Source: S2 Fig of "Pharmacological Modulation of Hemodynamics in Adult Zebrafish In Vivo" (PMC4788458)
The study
The authors paralyse adult zebrafish (10–14 months old, wild-type AB background with green fluorescent endothelial cells) with μ-conotoxin GIIIB, perfuse them through the mouth with system water, add drugs to this water, and measure heart rate, blood flow velocity and shear stress in the living fish.

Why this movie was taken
It gives examples of blood flow in the submental vein, on the underside of the head, before and after 1 mmol/L sodium nitroprusside, a nitric oxide donor. Title cards separate the parts; the first reads "baseline (ctrl)". Images are greyscale, from a stereomicroscope camera; no fluorescent marker is stated for this movie. In the study, the vein is 40–70 µm wide, recordings cover about 300 µm of its length, last 3 s at 37 frames per second, and the drug is assessed after 10 min. The perfusion pump is stopped during recording. No clock or scale bar is visible in the frames checked; playback speed, and whether clips are slowed or repeated, is unsure.

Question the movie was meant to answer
How does blood move through the submental vein before and after the drug, and is there any difference?

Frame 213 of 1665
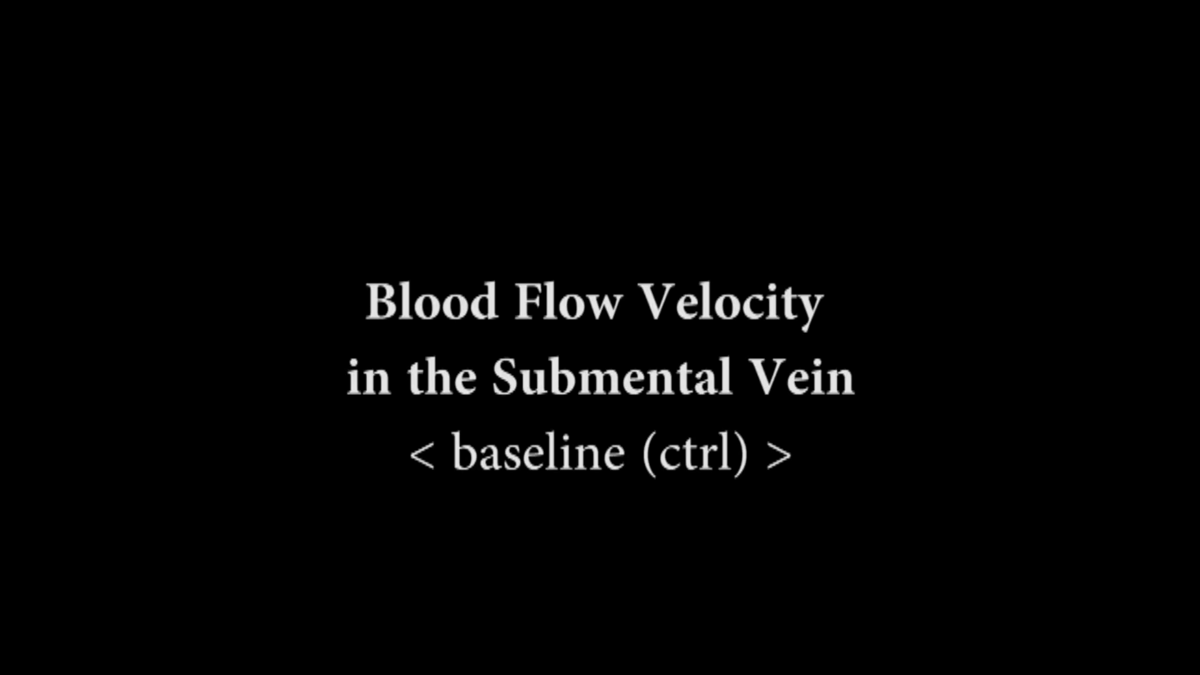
The system is the venous drainage under the head of a living adult zebrafish. An endothelial tube, the submental vein, carries blood back toward a heart with one atrium and one ventricle. In fish generally, the ventricle pumps blood through the gills first, then to the body, so venous blood arrives at low pressure with its pulse largely damped. The nucleated, oval red cells should supply the moving contrast here, since no label is stated. μ-Conotoxin GIIIB blocks skeletal-muscle sodium channels and so stills the fish while the heart keeps beating; water perfused through the mouth supplies the gills with oxygen and carries the drug.

The experiment will probe nitric oxide. Sodium nitroprusside releases it, and in vertebrate vascular smooth muscle it activates soluble guanylate cyclase, raising cGMP and relaxing the wall. Velocity in this vein could move either way: dilated upstream arteries may deliver more blood, while a wider vein or lower driving pressure would slow each cell. Velocity alone therefore cannot reveal which vessel responded.

The circulation's present state is not visible, because this frame is only the title card announcing "baseline (ctrl)". It tells us that the coming recording represents the fish before the drug, the reference for any later change.

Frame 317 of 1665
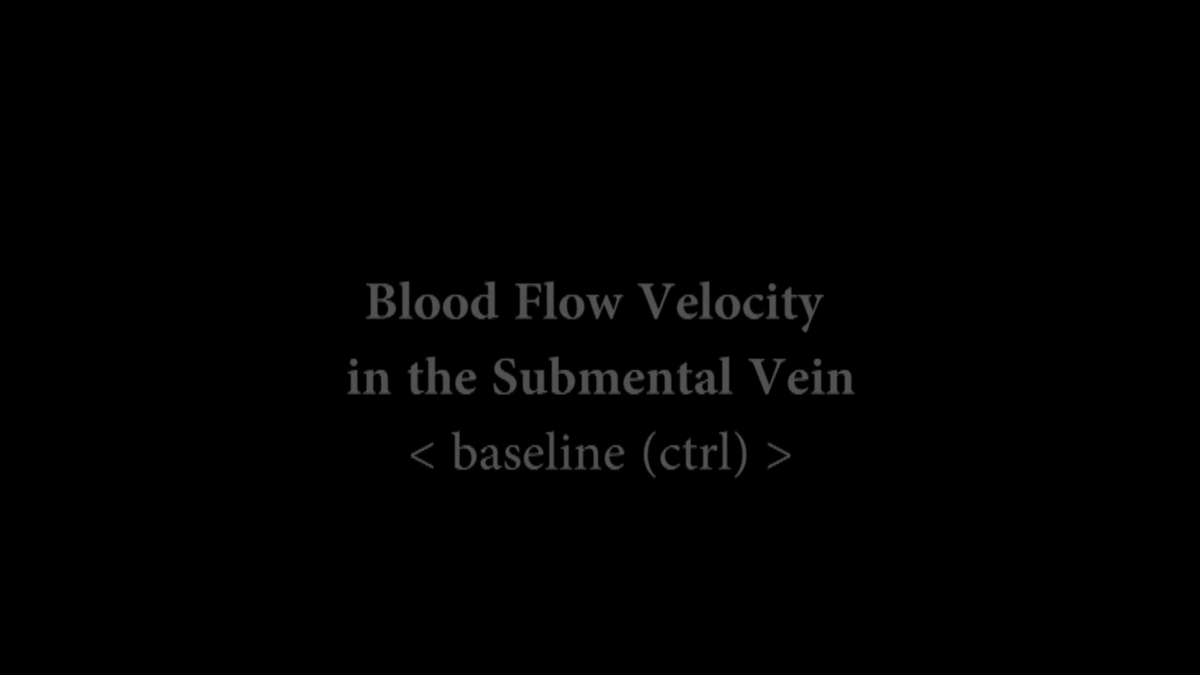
The circulation is still out of view: the baseline title card only fades, so this interval says nothing about how the blood moves in the vein, and the fading carries no physiological time.

The coming recording should show the untreated fish, but that is not a state without nitric oxide signalling. In vertebrates generally, vessel tone at rest balances constrictor drive against endogenous dilators, and nitric oxide can be one of them, so the donor would probably add to an existing signal. The useful baseline features will be how fast the red cells travel, whether they surge with each heartbeat, and how wide the vein is. The pump is stopped during recording, so any surge should come from the fish itself.

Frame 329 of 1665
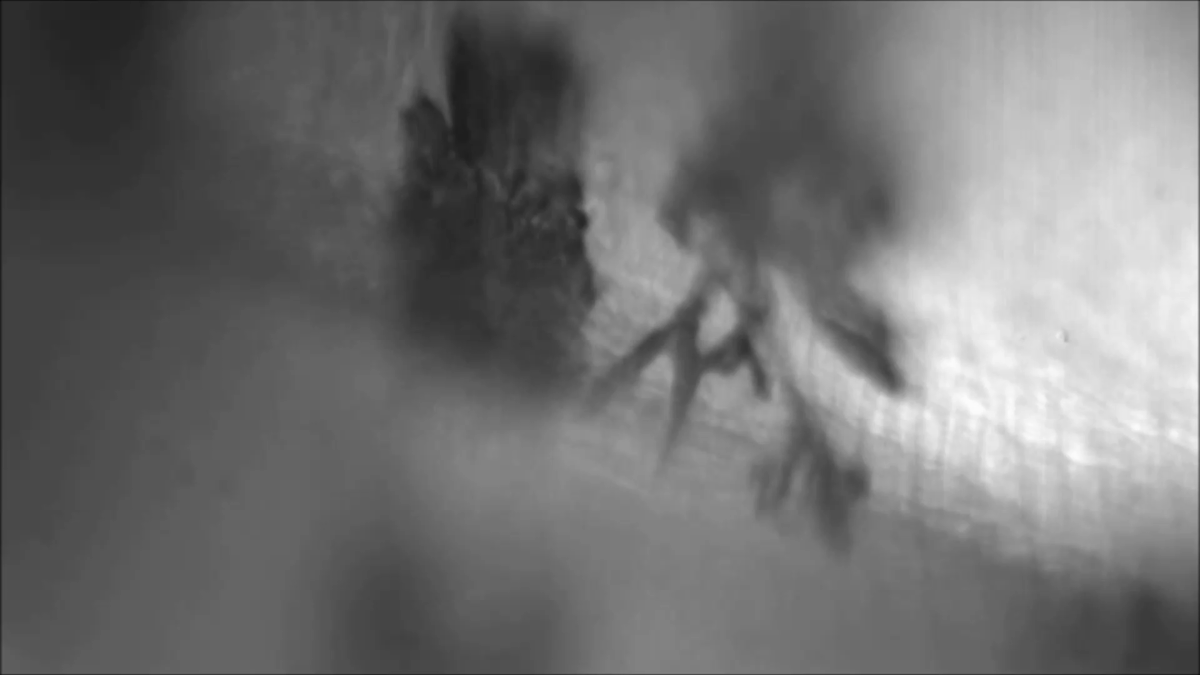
The living tissue under the untreated fish's head is now in view, and the submental vein probably runs obliquely through it, along the textured band passing beneath the branched dark cells. Individual red cells cannot be told apart with confidence, and one tissue view cannot give their speed, direction or pulse.

The dark cells are probably melanophores, pigment cells whose melanin absorbs light; no dye is needed to see them. Their pigment extends into forked arms, so the melanosomes are at least partly dispersed along the cell processes. In fish generally, noradrenaline draws melanosomes inward by lowering cAMP, so this dispersal hints against a strong adrenergic response, though it is weak evidence about vessel tone.

These cells do not belong to the bloodstream. They should stay fixed while blood passes, giving landmarks for separating flow from movement of the whole fish, but their pigment also hides parts of the vessel.

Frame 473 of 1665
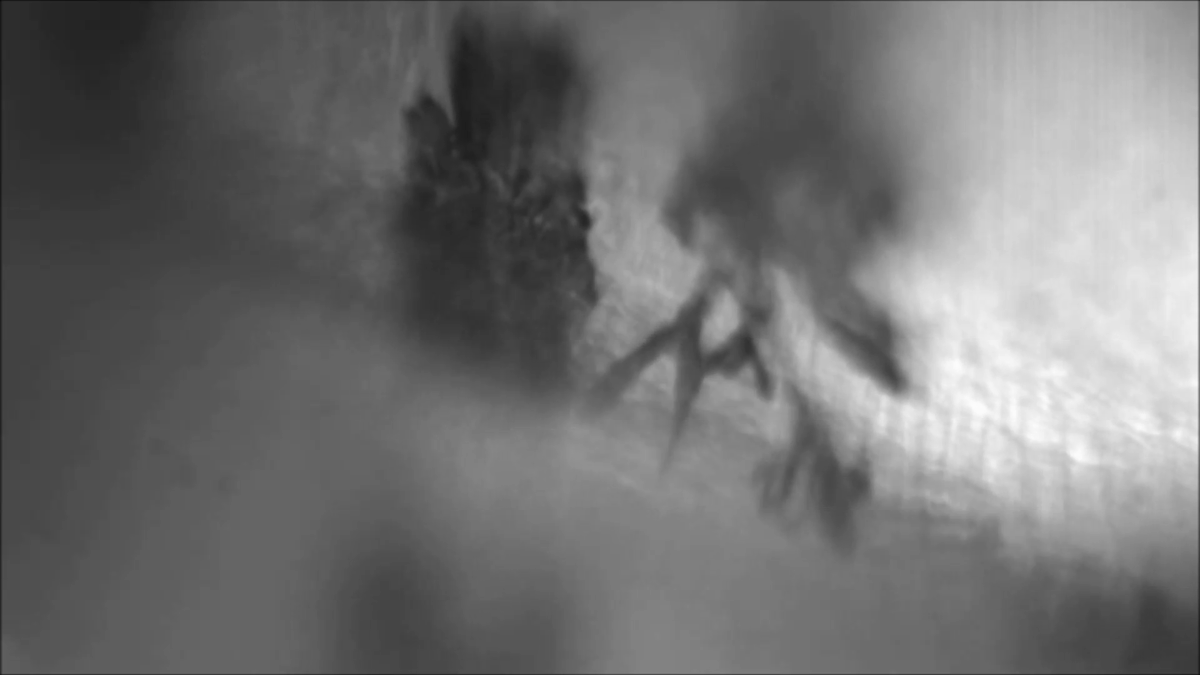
Blood is flowing through the submental vein of the untreated fish, and its direction can be read. The fine grain in the oblique band advances from beneath the dense pigment patch, past the forked melanophore arms and onward along the vein, while those arms stay almost fixed. Passing red cells, each scattering light differently as it moves and tumbles, best explain this grain; movement of the whole head would carry pigment and grain alike.

The typical advance is about 0.85 of the moving band's width every three frames, and it is smaller along the border nearer the melanophore bodies than in midstream. That is what laminar flow would give: viscosity holds blood back at the endothelium, and this gradient is the shear the wall senses. The advance is similar early and late in the clip, so there is no sign of a stop, but the views are too far apart to test for heartbeat-linked surges.

The near-stillness of the tissue fits effective muscle block with the pump off, leaving the heart as the likely driver. The melanophores' unchanged pigment says little about adrenergic tone, since in zebrafish the rapid nervous response still takes a few minutes (PMC1657052).

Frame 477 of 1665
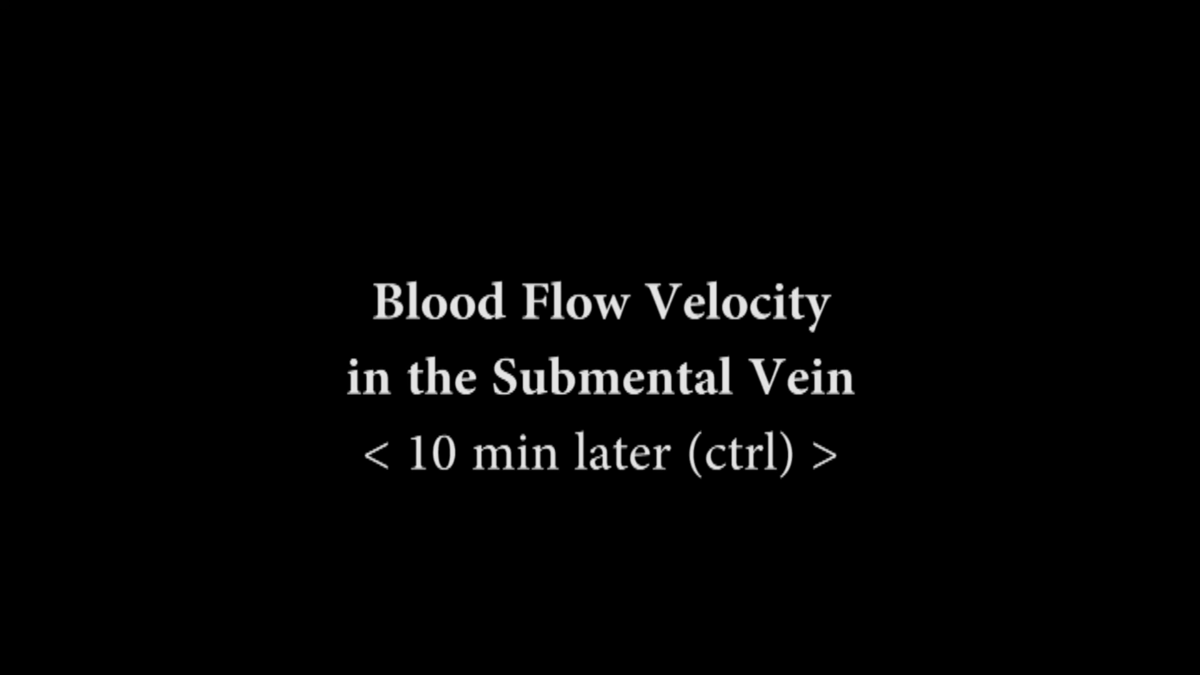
The untreated circulation passes out of view here, and the next recording will come from it after ten minutes without the drug: the title now reads "10 min later (ctrl)". Up to the cut, the melanophores hold their place and no new vascular event appears. The cut itself represents ten minutes of unseen physiology, not a sudden change in flow.

This corrects my earlier reading: "baseline (ctrl)" opens an untreated time control, so it is not necessarily the pre-drug state of the fish that will receive nitroprusside.

Such a control matters because paralysed fish cannot ventilate their own gills and depend on the mouth perfusion for oxygen. In fish generally, hypoxia can slow the heart and constrict gill vessels, while handling stress releases catecholamines; either could alter venous flow over ten minutes. If the red cells later move much as before, the preparation is probably stable enough for a drug effect to stand out.

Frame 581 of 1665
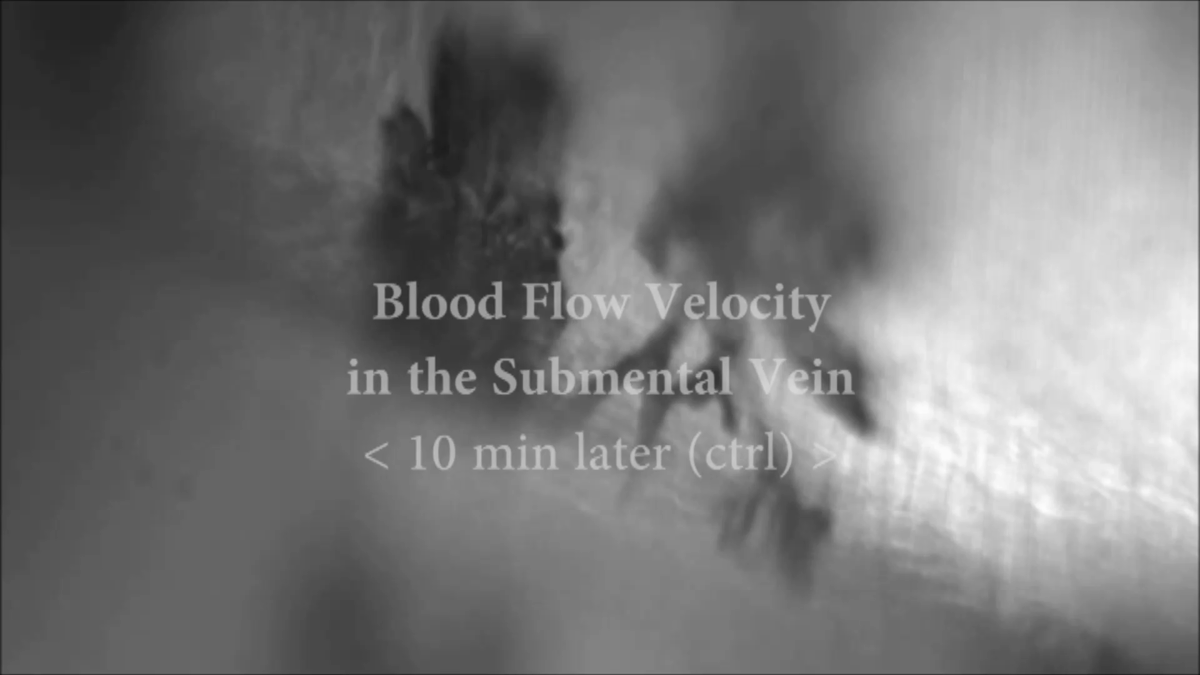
The same untreated preparation comes back into view after ten minutes, and its melanophores still hold pigment out along their forked arms beside the oblique band that is probably the submental vein. Ten minutes is long enough to make this more informative than the short baseline clip: in fish generally, noradrenaline can pull melanosomes toward the cell centre within minutes. Their continued spread therefore argues, weakly, against a strong, sustained catecholamine surge from handling or poor oxygenation. It does not measure vascular tone, because melanophores and vessel muscle can respond differently to the same hormone.

Whether the heart still drives blood through the vein as before is not yet known. The band shows a fine, uneven grain where it emerges from beneath the pigment, but this single view, still fading in, cannot separate moving red cells from fixed tissue, nor reveal a change in calibre. The stability of flow must be judged from the turnover of that grain in the coming recording.

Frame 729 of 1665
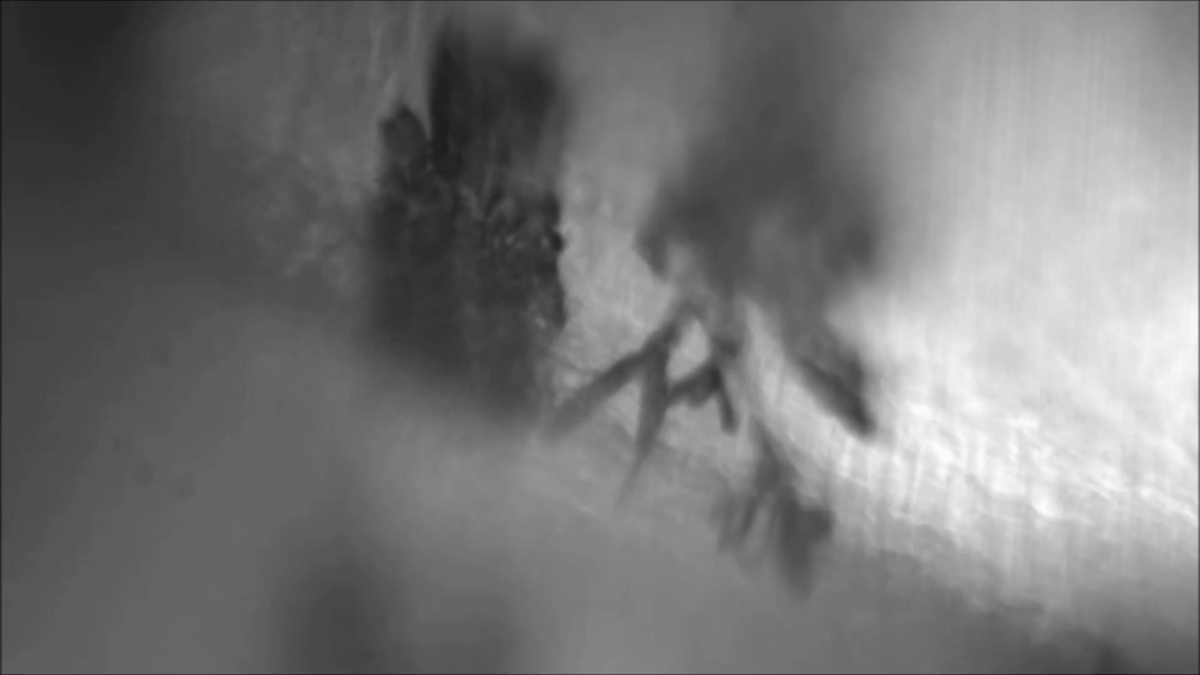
Blood is still moving through the submental vein after ten untreated minutes, and in the same direction: the grain advances from the dense pigment patch toward and past the forked melanophore arms, which stay in place. The grain also moves on the far side of the patch, so the vessel continues beneath the pigment.

The heart is therefore probably still driving venous return, and the paralysed preparation has not failed. The moving band is about as wide as at baseline, within a few per cent, so the vein has not obviously constricted or dilated. The cells may be somewhat slower, perhaps by a fifth: they advance about 0.7 of the band's width every three frames on average, against 0.85 before. The steps alternate between small and large, probably because camera images are held for unequal numbers of movie frames, so this difference is not secure. Heartbeat-linked surges stay hidden.

If calibre is steady, wall shear, which in vertebrates generally stimulates endothelial nitric oxide release, would follow velocity. A modest fall over ten minutes without drug would matter, because a drug effect of similar size could not then be told from drift.

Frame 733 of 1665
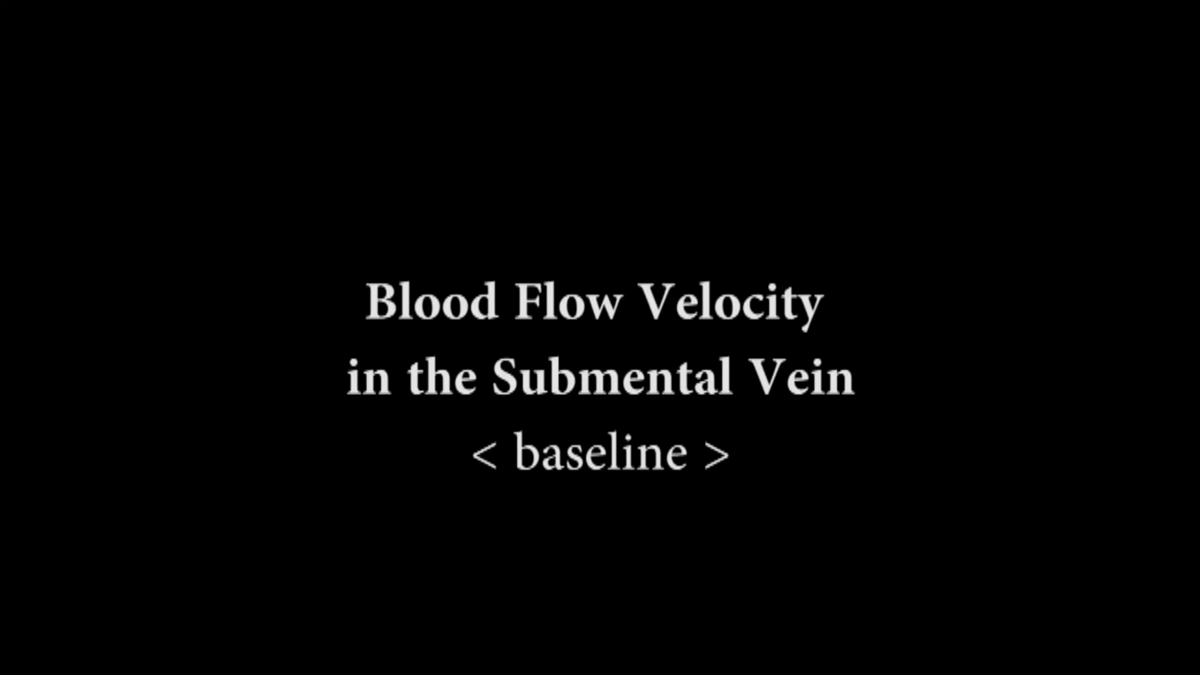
The untreated time control ends here with no new vascular event, and the movie moves to another starting state. The title now reads "baseline" without "(ctrl)", so the next recording probably shows a circulation before a drug, but the card names none. The cut is not a physiological change, and no blood or vessel is in view. This supports the earlier correction that the first clips were a separate control.

Whether this is another fish is not stated, but its melanophore pattern should help to tell. If it is, resting velocity may differ between the two animals through heart rate, stroke volume, vein calibre and vessel tone, so any response should be judged against this fish's own baseline. That baseline also limits the response: in vertebrates generally, smooth muscle that is already relaxed has little room to dilate further, and a heart already beating fast has little room to speed up.

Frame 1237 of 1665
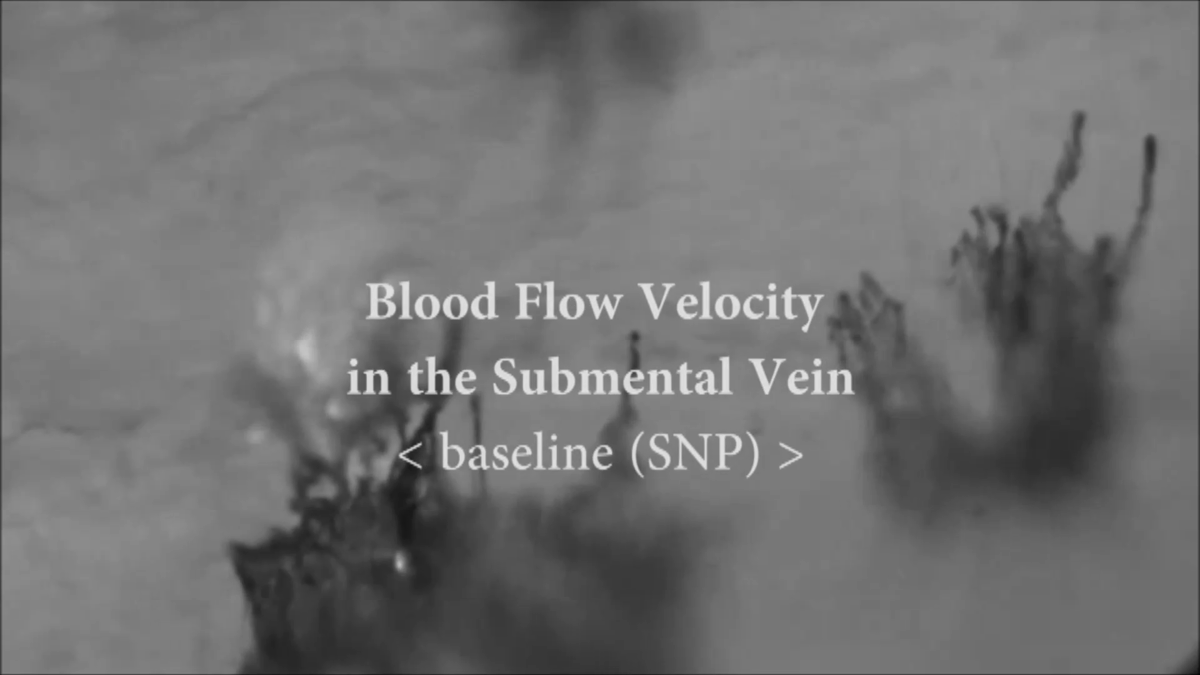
The circulation responds to a different drug in this stretch: a plain "baseline" recording is followed by one titled "after 10 min Isoprenaline", a beta-adrenergic agonist, before a new title, "baseline (SNP)", introduces the nitroprusside series.

Before isoprenaline, densely packed red cells fill a broad vein beside a compact and a larger melanophore, and advance along it toward the larger one. Afterwards the cells in the same vein are drawn into longer streaks, about three and a half times as long as thick against two before, and can no longer be matched between views. If the exposure was unchanged, each cell travels farther during it, so blood is probably moving faster. In vertebrates generally, beta-adrenergic drive raises heart rate and contractility, which would do this; the heart itself is not in view.

The melanophores probably respond too. The compact cell's dark area grows by about a third to two-thirds while its centre pales, as if melanosomes had moved outward. Raised cAMP disperses melanosomes in zebrafish (PMC9693263), and beta-receptors could supply it, though focus also changed. Brief jolts of the tissue occur before this drug as well.

The incoming nitroprusside site has a different pigment pattern, two tufted groups with dispersed arms, so it is probably another fish or region, to be judged against its own baseline.

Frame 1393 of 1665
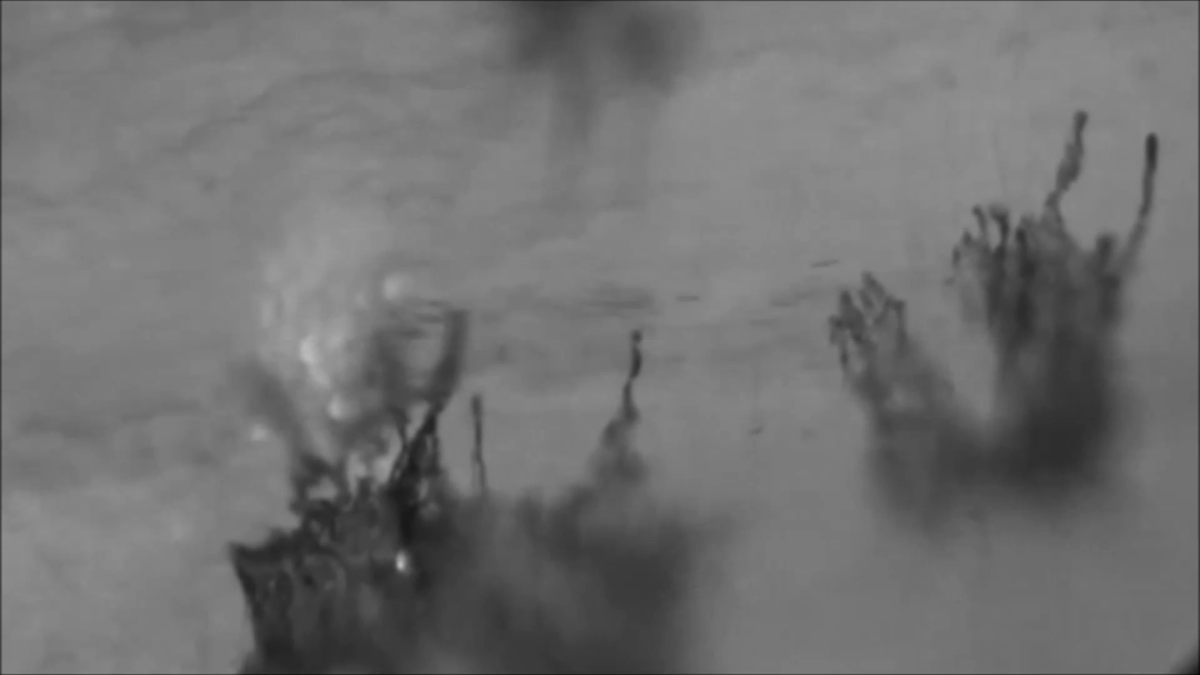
Blood is flowing through the submental vein before nitroprusside, from the first melanophore tuft toward the second. The vein crosses almost straight between them, passing just beyond the tips of the shorter pigmented arms. Thin dark strokes along this path are most likely red cells. In fish generally these are flattened, nucleated ovals, so cells turned edge-on to the view and aligned by shear would look like short strokes; motion during each exposure may lengthen them too.

Some cells can be followed. Around frames 1309–1315 a pair of strokes keeps much of its spacing as it moves past the slender pigmented arm toward the second tuft. Over the whole clip the commonest advance is about 0.8 of the moving band's width every three frames. The strokes recur throughout, so there is no sign of a lasting stop, and venous return probably continues with the pump off. Heartbeat-linked surges remain unresolved.

Moving cells appear across a steady width throughout the clip, so calibre shows no clear change, although a band of moving cells may be narrower than the lumen. This is the reference against which the drug recording should be judged.

